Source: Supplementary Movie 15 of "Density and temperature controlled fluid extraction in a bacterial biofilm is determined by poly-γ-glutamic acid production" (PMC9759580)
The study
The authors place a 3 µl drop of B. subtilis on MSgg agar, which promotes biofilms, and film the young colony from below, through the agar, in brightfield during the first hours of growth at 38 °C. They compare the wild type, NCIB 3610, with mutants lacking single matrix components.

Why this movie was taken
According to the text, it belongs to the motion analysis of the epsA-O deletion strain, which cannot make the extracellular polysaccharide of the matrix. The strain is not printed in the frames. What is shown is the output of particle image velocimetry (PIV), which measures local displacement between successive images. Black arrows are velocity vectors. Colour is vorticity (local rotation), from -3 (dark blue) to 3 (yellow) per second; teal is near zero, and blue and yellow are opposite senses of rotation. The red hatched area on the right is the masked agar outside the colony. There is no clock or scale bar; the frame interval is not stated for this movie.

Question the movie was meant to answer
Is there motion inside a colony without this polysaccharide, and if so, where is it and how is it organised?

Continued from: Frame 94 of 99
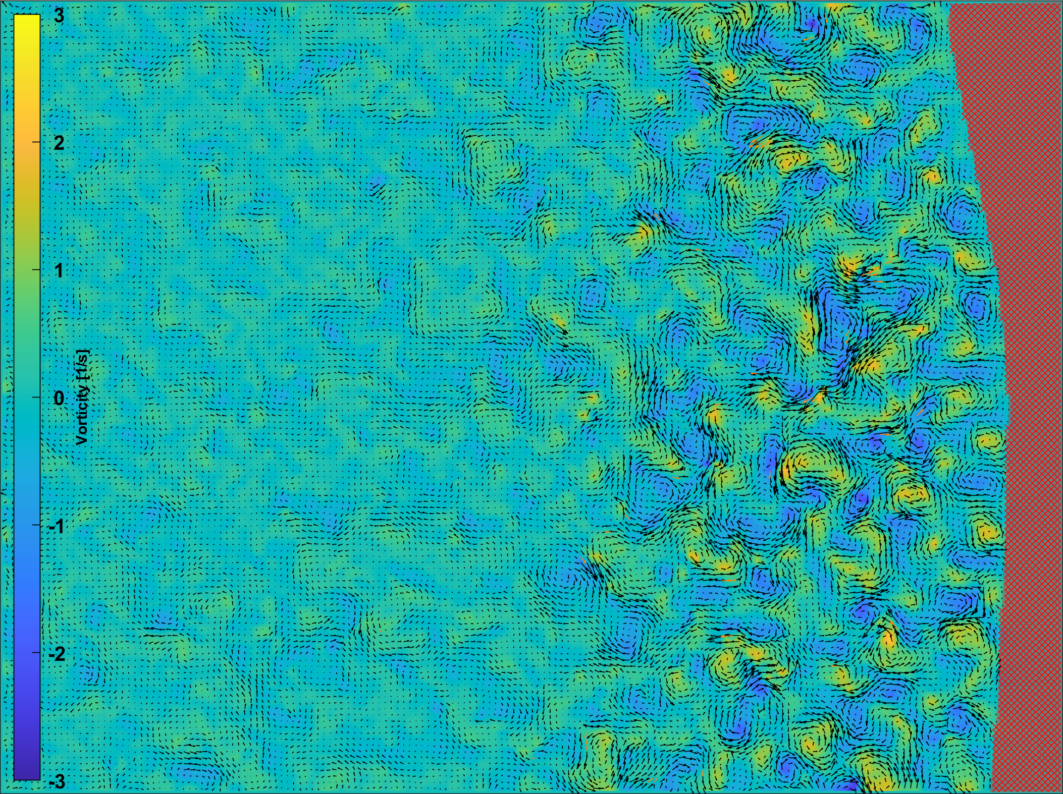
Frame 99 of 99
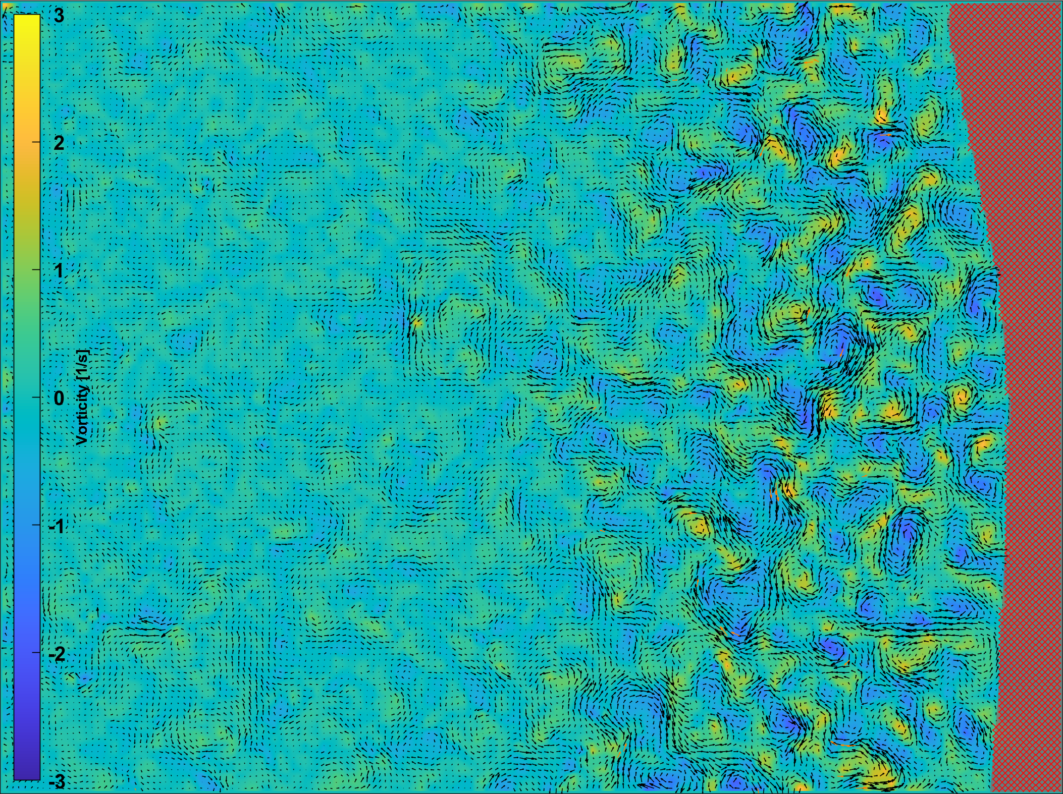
The outer-zone swimmers end the movie still turbulent, breaking up the broad lower mid-band vortex while forming others. That loop joins a same-sense neighbour as a chain for about two images, then fragments. The lane-like vortex near the mid-margin grows a second branch and splits into a round whirl and a separate same-sense swirl below, while the fast oblique stream on its flank persists. Closer to the margin, cells build two elongated vortices of that same sense over the last three images.

Against this turnover, the vortex site just behind the lower mid-margin is still turning in the sense it had at the start, 9.8 s ago, although its strength has varied. Rotation that outlasts the surrounding swirls many times over supports a pinning or sheltering edge there.

At the inner fringe, cells replace the earlier broad loop with another higher up, and sustain a wide, slow circulation at mid-height for about four images. The deeper interior remains mostly still.

If the strain is as described, its cells move collectively without epsA-O polysaccharide, mainly in a persistent outer band of transient, counter-rotating swirls. Flagella remain the likely motor; this movie alone cannot separate losing the polysaccharide from losing EpsE, or show how the wild type differs.

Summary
The colony behaves as two coupled zones: an outer band of collectively moving rods and an interior with little shared motion. The companion brightfield movie of the same field has a clock and scale bar, which put frames 1 to 99 within 9.8 s, at 0.1 s per image. In a band roughly 0.3 mm wide, cells move at about 5 µm per second, locally above 10, in swirls of both senses about 30 µm apart, with no net outward drift. Band width and strength stay steady, but mid-band flows last about half a second, less than one turn. A ring forms by frame 30 and is gone by 35, broad loops arise by 63 and break up by 68, and a stream flanked by opposed loops at 78 is lost by 83. Most swirls are thus momentary velocity patterns, not loops that cells complete. Rotation lasts longer near the margin. Vorticity near 2 per second would mean a turn in about six seconds, much too fast for growth. Flagellar thrust is the likely power source, with crowded rods aligning and dragging their neighbours. Speed falls gradually inward, and deeper cells make only occasional weak flows, as around frames 41, 52 and 78.

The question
Yes: if the strain is the epsA-O deletion, its cells move collectively, mainly in a broad band behind the margin. Motion fades gradually inward and is organised as transient swirls of both senses, without a shared outward flow. Frames 1, 30, 52, 78 and 99 all show this, so the movie clearly answers where the motion is and how it is organised. It only partly explains it. The strain is not printed, flagella are not visible, and there is no wild type here for comparison. Deleting epsA-O also removes the EpsE motor clutch (PMC3000366), so polysaccharide loss cannot be isolated as the cause. Poor contrast is unlikely to explain the quiet interior, because its brightfield texture is comparable and easier to match between images. That texture still changes within about half a second, so interior cells may jiggle without moving together.

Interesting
First, one site just behind the lower mid-margin turns in the same sense almost throughout frames 1 to 99, and rotation near the margin persists longer than in the mid-band. The edge may pin or reseed a vortex. Confidence is high that the persistence is real, because displacement measured in the unmasked brightfield images agrees; it is low on the cause. Tracking fluorescent cells there and comparing margins of different curvature would test it.

Second, interior cells sometimes move without a visible link to the band. The weak ring at frame 41 opens by 45 into a stream that lasts to about 49, and a curved flow follows at 52. Pockets of motile cells may persist there. Confidence is moderate to high that the motion is real and low on the cause, since a few fast vectors may be errors or a passing object. Combining a flagellin (hag) reporter with cell tracking would test this.

Third, motion at the inner fringe is slower but stays correlated over somewhat longer distances than near the margin. A thicker layer may set larger swirls, as in other bacterial suspensions (PMC11481389); cell density or length could also contribute. Confidence is moderate in the trend and low on the cause. Vortex statistics by depth, confocal thickness maps and strains of different cell length would test it.

